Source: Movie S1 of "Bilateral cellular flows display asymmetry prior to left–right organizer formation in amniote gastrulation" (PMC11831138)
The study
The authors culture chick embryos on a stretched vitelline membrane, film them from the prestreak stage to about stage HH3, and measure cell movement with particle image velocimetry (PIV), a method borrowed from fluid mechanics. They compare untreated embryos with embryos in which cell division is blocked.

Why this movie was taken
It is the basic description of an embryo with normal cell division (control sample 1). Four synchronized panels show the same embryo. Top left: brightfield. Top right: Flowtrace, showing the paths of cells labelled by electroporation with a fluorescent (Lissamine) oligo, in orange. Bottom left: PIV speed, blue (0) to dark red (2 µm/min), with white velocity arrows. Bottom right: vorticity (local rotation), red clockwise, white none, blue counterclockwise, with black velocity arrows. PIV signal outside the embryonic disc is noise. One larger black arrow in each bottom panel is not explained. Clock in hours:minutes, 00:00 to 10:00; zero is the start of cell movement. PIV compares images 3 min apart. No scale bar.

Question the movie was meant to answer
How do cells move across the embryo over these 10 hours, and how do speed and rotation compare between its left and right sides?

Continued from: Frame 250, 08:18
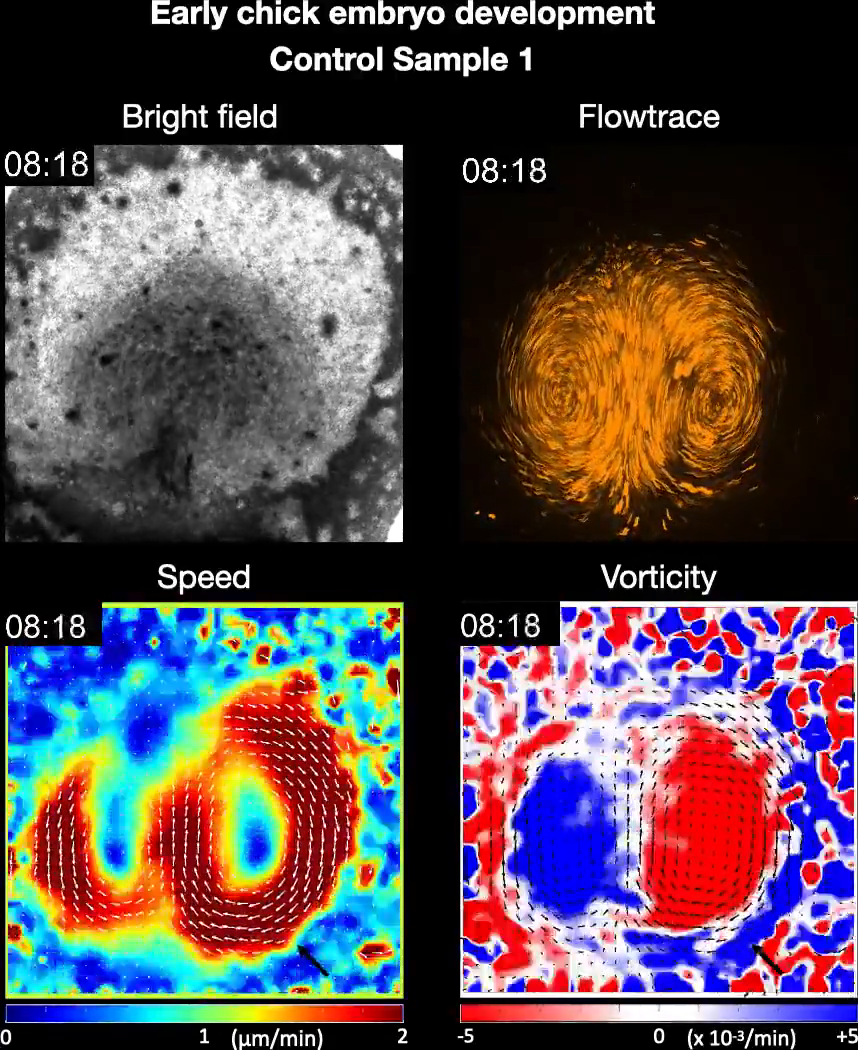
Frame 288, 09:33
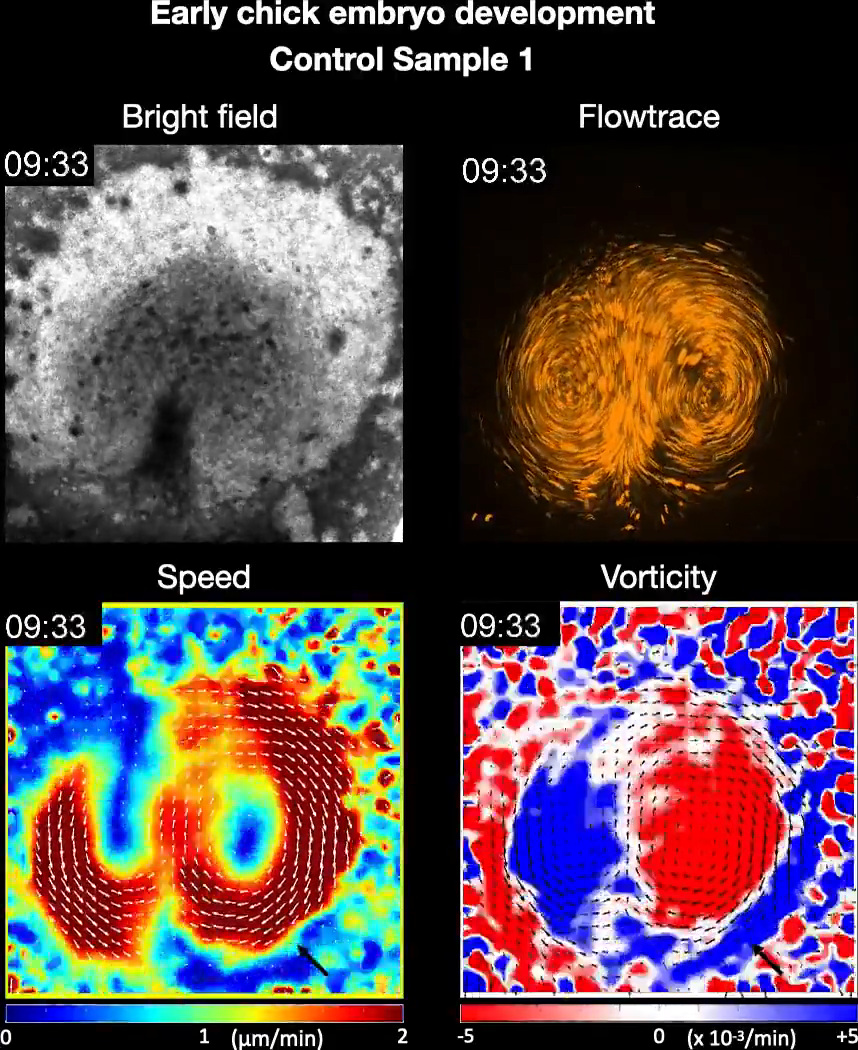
The epiblast has now built a distinct early primitive streak where its two flank streams meet. The compact midline patch darkens and lengthens forward, forming a narrow rod by 09:06–09:33 with clearer tissue on either side. It probably darkens because converging cells pile up and the sheet thickens; ingression and a groove cannot be seen. Labelled-cell tracks pinch together at its base and fan out anteriorly, fitting posterior convergence with forward extension.

The midline stream is strong at 08:30–08:54, drops abruptly by 09:00 and reaches roughly 1–1.4 µm/min by 09:21, then partly recovers, while both flanks stay near 2. Brightfield texture in the midline slows too. The area opaca shifts backward by at most about 0.3 µm/min, so most of this slowing belongs to the midline tissue itself, as the streak thickens there.

At 08:42 the arrow-side posterior arc fades while its partner stays fast, reversing the 08:18 bias. Yet the clockwise domain remains broader, and the arrow-side stream again reaches farther anteriorly by 09:33. The bias fluctuates but keeps returning to this side.

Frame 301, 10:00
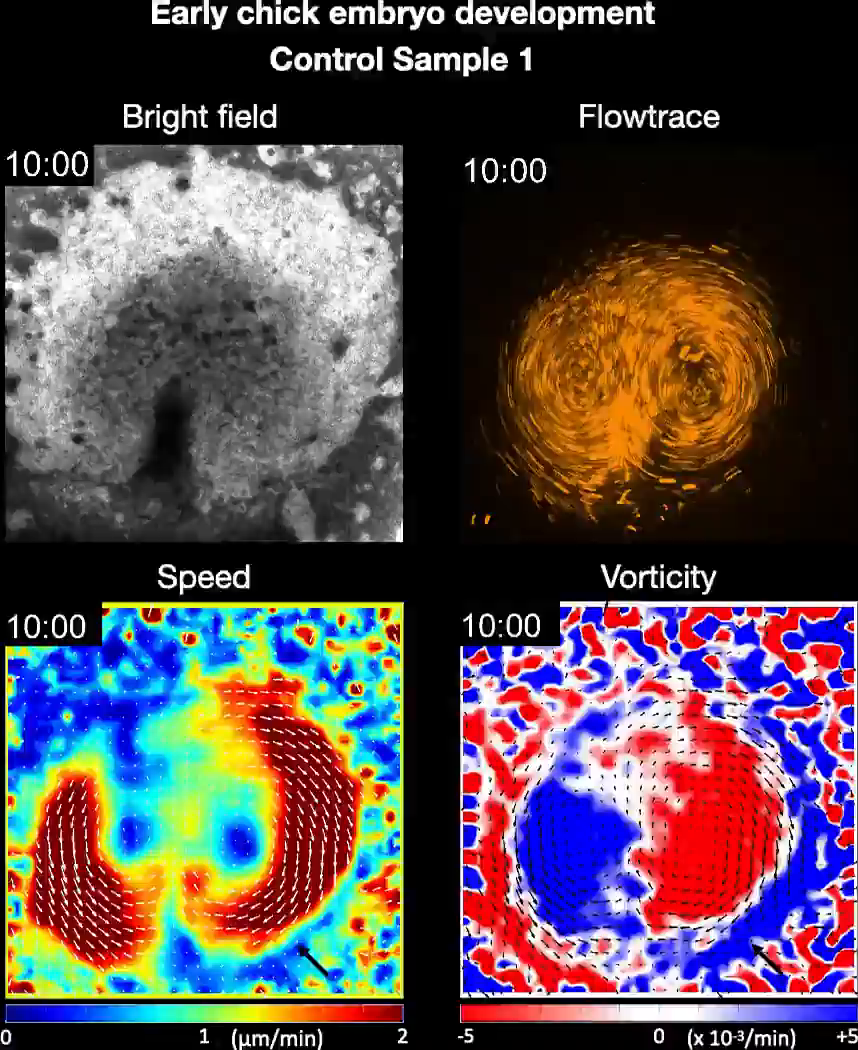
The epiblast ends the movie with its paired circulation intact, but its forward midline stream has weakened. That stream falls from about 1.6–1.8 µm/min to roughly 1 by 09:48 and stays low, while both flanks remain at the 2 µm/min limit. The flanks broaden toward 09:48–09:54 and the slow cores sit closer to the midline, opposite to the 07:45 surge, yet the area opaca shifts backward by only about 0.2 µm/min. Drift therefore explains little, and forward movement of the midline itself is easing. Thicker streak tissue may resist flow; in other chick work, ingression through the streak also becomes a sink that draws cells in and counteracts its extension (PMC7511600), but ingression is not visible here.

The early streak remains a dark midline rod whose tip still creeps forward a little, partly because it keeps darkening; the sharper outline at 10:00 comes from image compression. Labelled-cell whorls persist. The arrow-side stream and clockwise domain still reach farther anteriorly, a modest asymmetry in extent; any difference in peak speed is hidden above the scale. Without a division-blocked embryo, this movie cannot show what division contributes.

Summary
The area pellucida epiblast turns posterior convergence into a sheet-wide, paired circulation. In other chick work, posterior cells contract and intercalate, drawing both flanks backward and pushing midline tissue forward; neither cell behaviour is resolved here. At 00:00 the epiblast moves largely in one direction while the anterior area opaca stays still, so the sheet is spreading unevenly rather than drifting as a whole. By 01:15 two flank streams surround a quiet centre. From about 01:54 a forward midline stream appears, and by 02:33 two counter-rotating domains exist. These strengthen through 03:51, and by 06:21 flanks and midline all reach about 2 µm/min. The circulation then persists but fluctuates: a forward surge at 07:33–07:48 is followed by a nearly closed arrow-side ring at 08:18. Converging tissue darkens posteriorly and forms a distinct midline rod, probably the early streak, by 09:06–09:33. The midline stream slows abruptly around 09:00 and from about 09:48 stays near 1 µm/min, while both flanks remain fast. Labelled-cell whorls persist to the end.

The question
The movie answers the movement question clearly: cells flow backward along both flanks, converge posteriorly and move forward along the midline, forming two opposite rotations (03:51, 06:21, 08:18, 10:00). It answers the left–right comparison only partly. Both flanks repeatedly reach similar peak speeds (04:54, 07:24, 10:00), and the short-term leader switches, often within minutes. The clockwise, arrow-side domain is usually the larger from about 04:00 and almost always after 07:36, and the arrow-side fast stream is often longer, especially at 08:18 and 10:00. Values above 2 µm/min and 5 × 10⁻³/min are saturated, hiding differences in strength. Motion of the surrounding area opaca is too small to explain the main imbalances. The viewed surface is unstated and this is one embryo, so a consistent anatomical left–right bias cannot be claimed.

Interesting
1. The streams surge and change balance within minutes (07:24–08:00). During the surge the midline gains roughly what the flanks lose, yet the area opaca and anterior epiblast hardly move, so the middle and posterior area pellucida slides inside a nearly still frame. Posterior contraction may pulse, or the posterior rim may briefly lose its hold. The slide is clear, its cause uncertain. Imaging myosin together with rim movement, or cutting the posterior rim, would separate these.

2. At 10:00 both flanks still feed the posterior midline while forward flow is weak. Tissue may be thickening, ingressing or meeting a stiffer streak; ingression is known to counteract streak extension in other chick work (PMC7511600). Confidence is moderate that the slowing is real, since the area opaca barely shifts, but low for its cause. Area-change maps, with light-sheet imaging and laser cuts, would test this.

3. A broad dark arch reaches well ahead of the narrow rod (08:18, 10:00), so the darkening is not all streak. The arch's texture streams forward and outward much as the labelled epiblast does, so it could be thickened epiblast, or lower-layer tissue moving in step with it. The difference in extent is clear; the tissue's identity is a guess. Sections, with streak (TBXT) and hypoblast markers, or separate labelling of each layer would decide.

